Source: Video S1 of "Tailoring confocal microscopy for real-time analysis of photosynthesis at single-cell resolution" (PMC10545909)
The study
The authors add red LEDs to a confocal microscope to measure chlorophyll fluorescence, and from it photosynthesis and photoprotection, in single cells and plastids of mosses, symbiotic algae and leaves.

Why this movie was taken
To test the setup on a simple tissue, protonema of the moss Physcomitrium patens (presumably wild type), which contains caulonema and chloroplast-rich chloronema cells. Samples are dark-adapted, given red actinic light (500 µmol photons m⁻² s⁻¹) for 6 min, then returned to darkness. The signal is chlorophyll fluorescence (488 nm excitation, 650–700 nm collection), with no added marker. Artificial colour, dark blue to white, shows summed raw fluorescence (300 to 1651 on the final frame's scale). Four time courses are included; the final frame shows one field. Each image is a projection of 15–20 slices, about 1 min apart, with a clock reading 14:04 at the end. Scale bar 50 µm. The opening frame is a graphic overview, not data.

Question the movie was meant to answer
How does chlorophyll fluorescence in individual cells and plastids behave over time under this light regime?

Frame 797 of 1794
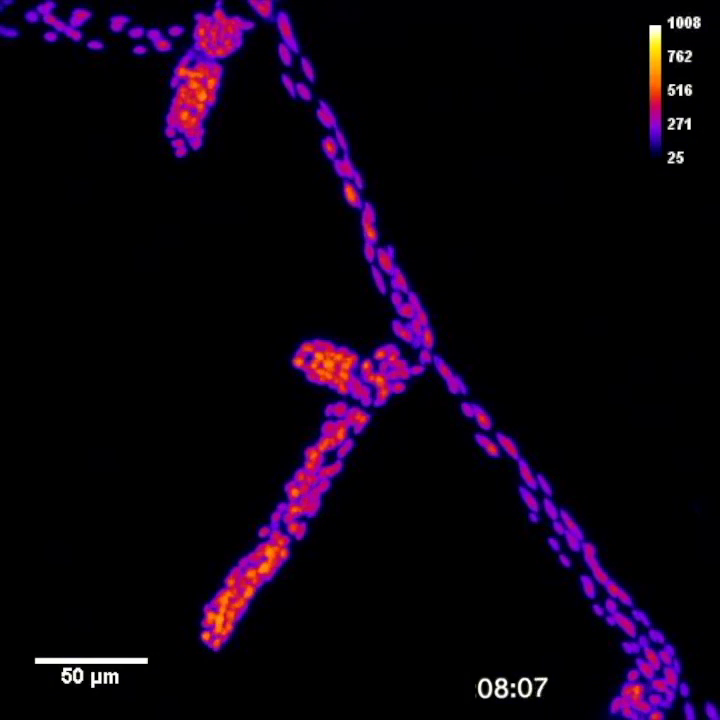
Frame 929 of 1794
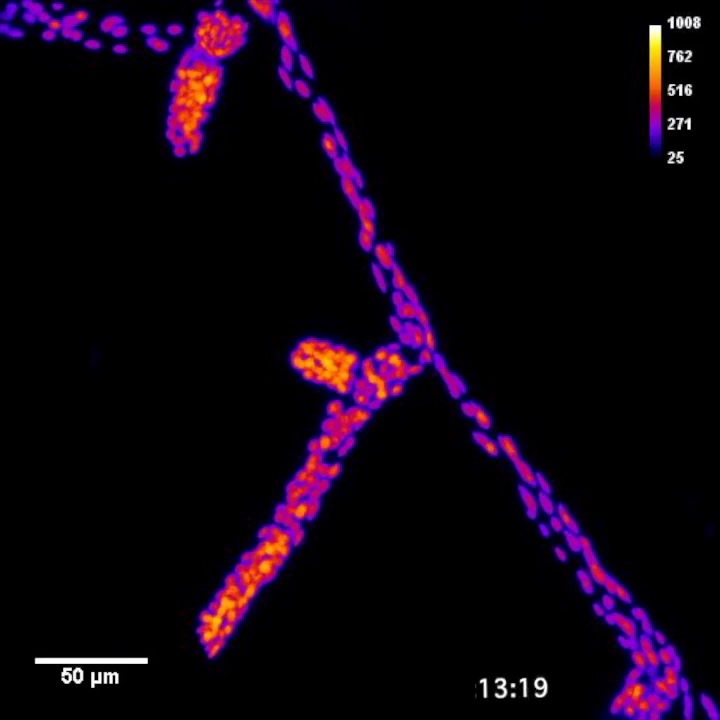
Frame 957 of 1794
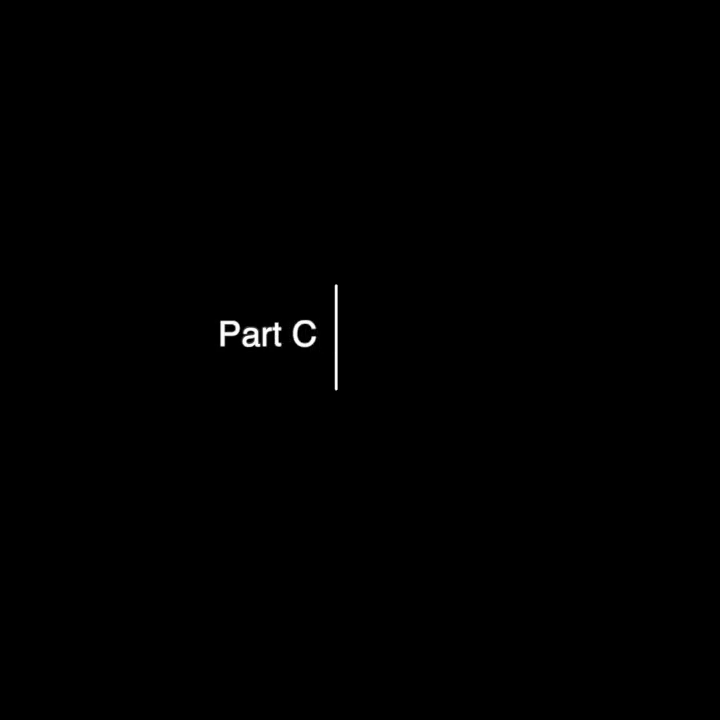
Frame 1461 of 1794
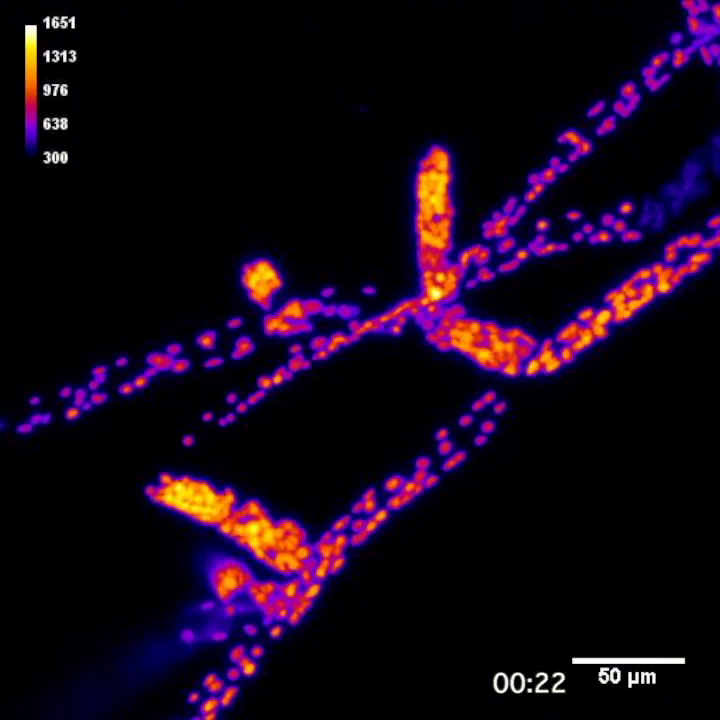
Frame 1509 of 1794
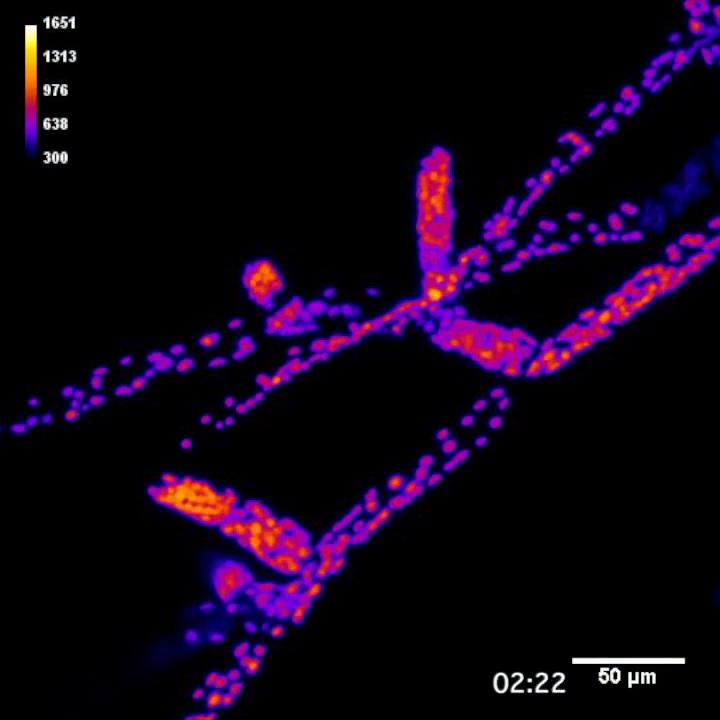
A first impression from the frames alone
Some neighbouring cells dim, rebound for one to two minutes and dim again in constant red light, while the crowded branches do not. Seen (interval recorded in note 17, not on these contact sheets): after light-on the round cell falls to about 77% of its dark level, returns to about 91%, then dims again; adjoining axial cells follow and settle at about 60-75%, while the crowded branches dim without rebounding. Known: in dark-adapted plants, NPQ can form transiently before carbon fixation activates and uses ATP and NADPH, which eases lumen acidity. Inference: these cells may activate carbon fixation or ATP synthase on a different schedule, or share a metabolic state with the cells they adjoin. The second dimming is not part of a simple induction transient and might be slower zeaxanthin-dependent quenching. A shared depth shift is the main rival.

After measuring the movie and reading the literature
Some moss cells rebrighten briefly in constant light
In one of four wild-type moss fields, some sparse filament cells and one round side cell dimmed when strong red light came on, brightened again at the next one or two images and then dimmed a second time, while the plastid-crowded branches in the same image only dimmed.

The decisive tests are missing: raw stacks for depth registration, light at each cell, lumen pH and a carbon-fixation block are not available, and the effect appears in 1 of 4 wild-type fields (4 of 20 tiles in Part C, 0 of 63 in the others).

Within that field it is clear. Moss plastids put into strong light dissipate energy as heat, so maximum fluorescence normally falls until the light goes off. In Part C a round side cell falls to 78% of its dark level, returns to 93% one image later and ends at 74%. The filament bearing it, a second axial filament and a segment to the right behave similarly; crowded branches fall monotonically. Tracked plastids rebound in 3 of 3, 8 of 10, 10 of 14 and 10 of 12 cases, against 1 of 36 in three crowded branches. Not every axial region joins in: one segment is flat in sum though 2 of 4 of its plastids rebound, and another filament has 3 of 12.

Raw colours show the effect without decoding. The dim image is not blurred and the cells do not drift, but the round cell's brightness profile flattens and its centroid moves under a pixel at the dip, so a small local focus change is unlikely rather than excluded.

Rebounding regions mostly recover soonest in the dark: 58-89% by the first dark image, against 21-45% in crowded regions, the oval cell and a lower filament. Exceptions exist: a filament without rebound reaches 56%, and two shallow-dipping regions do not rebound.

In the quenching mutant 0 of 59 tiles show the full motif, yet the mean of one mutant field carries a small rebound. The mutant therefore does not prove that the effect needs LHCSR.

The likeliest cause is transient photoprotection, easing as carbon fixation and ATP synthase draw on the proton gradient and then building again. The source paper gives this explanation for low light, and its 50 µmol trace shows peak, trough and second rise. Arabidopsis has similar timing. What remains as new is seeing it in some cells at 500 µmol beside others without it; the paper plots a monotonic 108-cell mean and end-level differences between cells.

Greater photosynthetic capacity and weaker local light would look alike here, and incomplete closure of reaction centres could contribute. The observation is confirmed in one field; the cause is inferred. That the round cell follows its filament is one case, unsupported by the oval cell, which does not rebound.

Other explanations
1. Depth or focus shift (about 10%). For: projection only; round-cell profile and centroid change slightly at the dip. Against: image sharp at the dip, no comparable shift, crossing branches monotonic, individual plastids agree, onset and reversal follow the light.
2. Less effective actinic light from local shading or unevenness (about 25%; a possible cause of transient NPQ, so it overlaps the main explanation). For: match to the paper's 50 µmol trace. Against: rebounding filaments lie on both sides of non-rebounding branches, arguing against a smooth field gradient; local shading not excluded.
3. Incomplete PSII closure, adding redox (slow Kautsky) changes (about 15%). For: 0.3% laser is the minimum judged to reach Fm; P. patens centres were not fully closed at 488 nm without DCMU in another setup; small rebound in mutant field C. Against: Y near zero at that setting.
4. State transitions (about 10%). For: occur in P. patens over minutes. Against: there, dark-adapted moss is taken as state 1 and red light drives state 2, the wrong direction for a rebound; could add to the second dimming.
5. Plastid movement (about 4%). For: plastids move and single tracks scatter. Against: whole-region sums agree.
6. Display, decoding or splicing (about 1%). Against: raw colours, one scale, both behaviours in one image.

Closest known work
Nearest: PMC10545909 (source, opened). Same organism, setup and movie; transient NPQ at low light, its explanation, and heterogeneity between cells are already reported. Left as new: the rebound in some cells of one field at 500 µmol, beside cells without it.
PMC9614318 (opened, passages): Arabidopsis NPQ maximum by 60 s, relaxing within 2 min through ATP synthase and the Calvin cycle, barely relaxing when a cycle enzyme is reduced; whole leaves.
PMC8229092 (opened, passages): transient NPQ at dark-to-light transition in Arabidopsis depends on PGR5; not cell-resolved.
PMC12963178 (opened, passages): P. patens state transitions; bulk; bears on rivals 3 and 4.
PMC13150299 (opened, passages): P. patens NPQ induction, LhcSR and zeaxanthin; bulk, 850 µmol; no rebound found in passages read.
PMC5945744 (abstract opening only): NPQ in different filament layers of an alga.

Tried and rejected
First tiling of Video S2 was invalid, the colour bar being read at the wrong place; relocated and repeated. Red spots in rebound maps of A, B and D rejected as plastid movement because tile sums do not rebound. A general caulonema rule rejected: caulonema-like filaments in A, B, D and some in C do not rebound. A rule that shallow dip or early dark recovery predicts rebound is only partly supported (exceptions). Clean absence in the mutant rejected: field C has a small rebound in its mean. Slice-by-slice depth test impossible without raw stacks. Ten searches found no single-cell description in moss; a limited search of open papers.

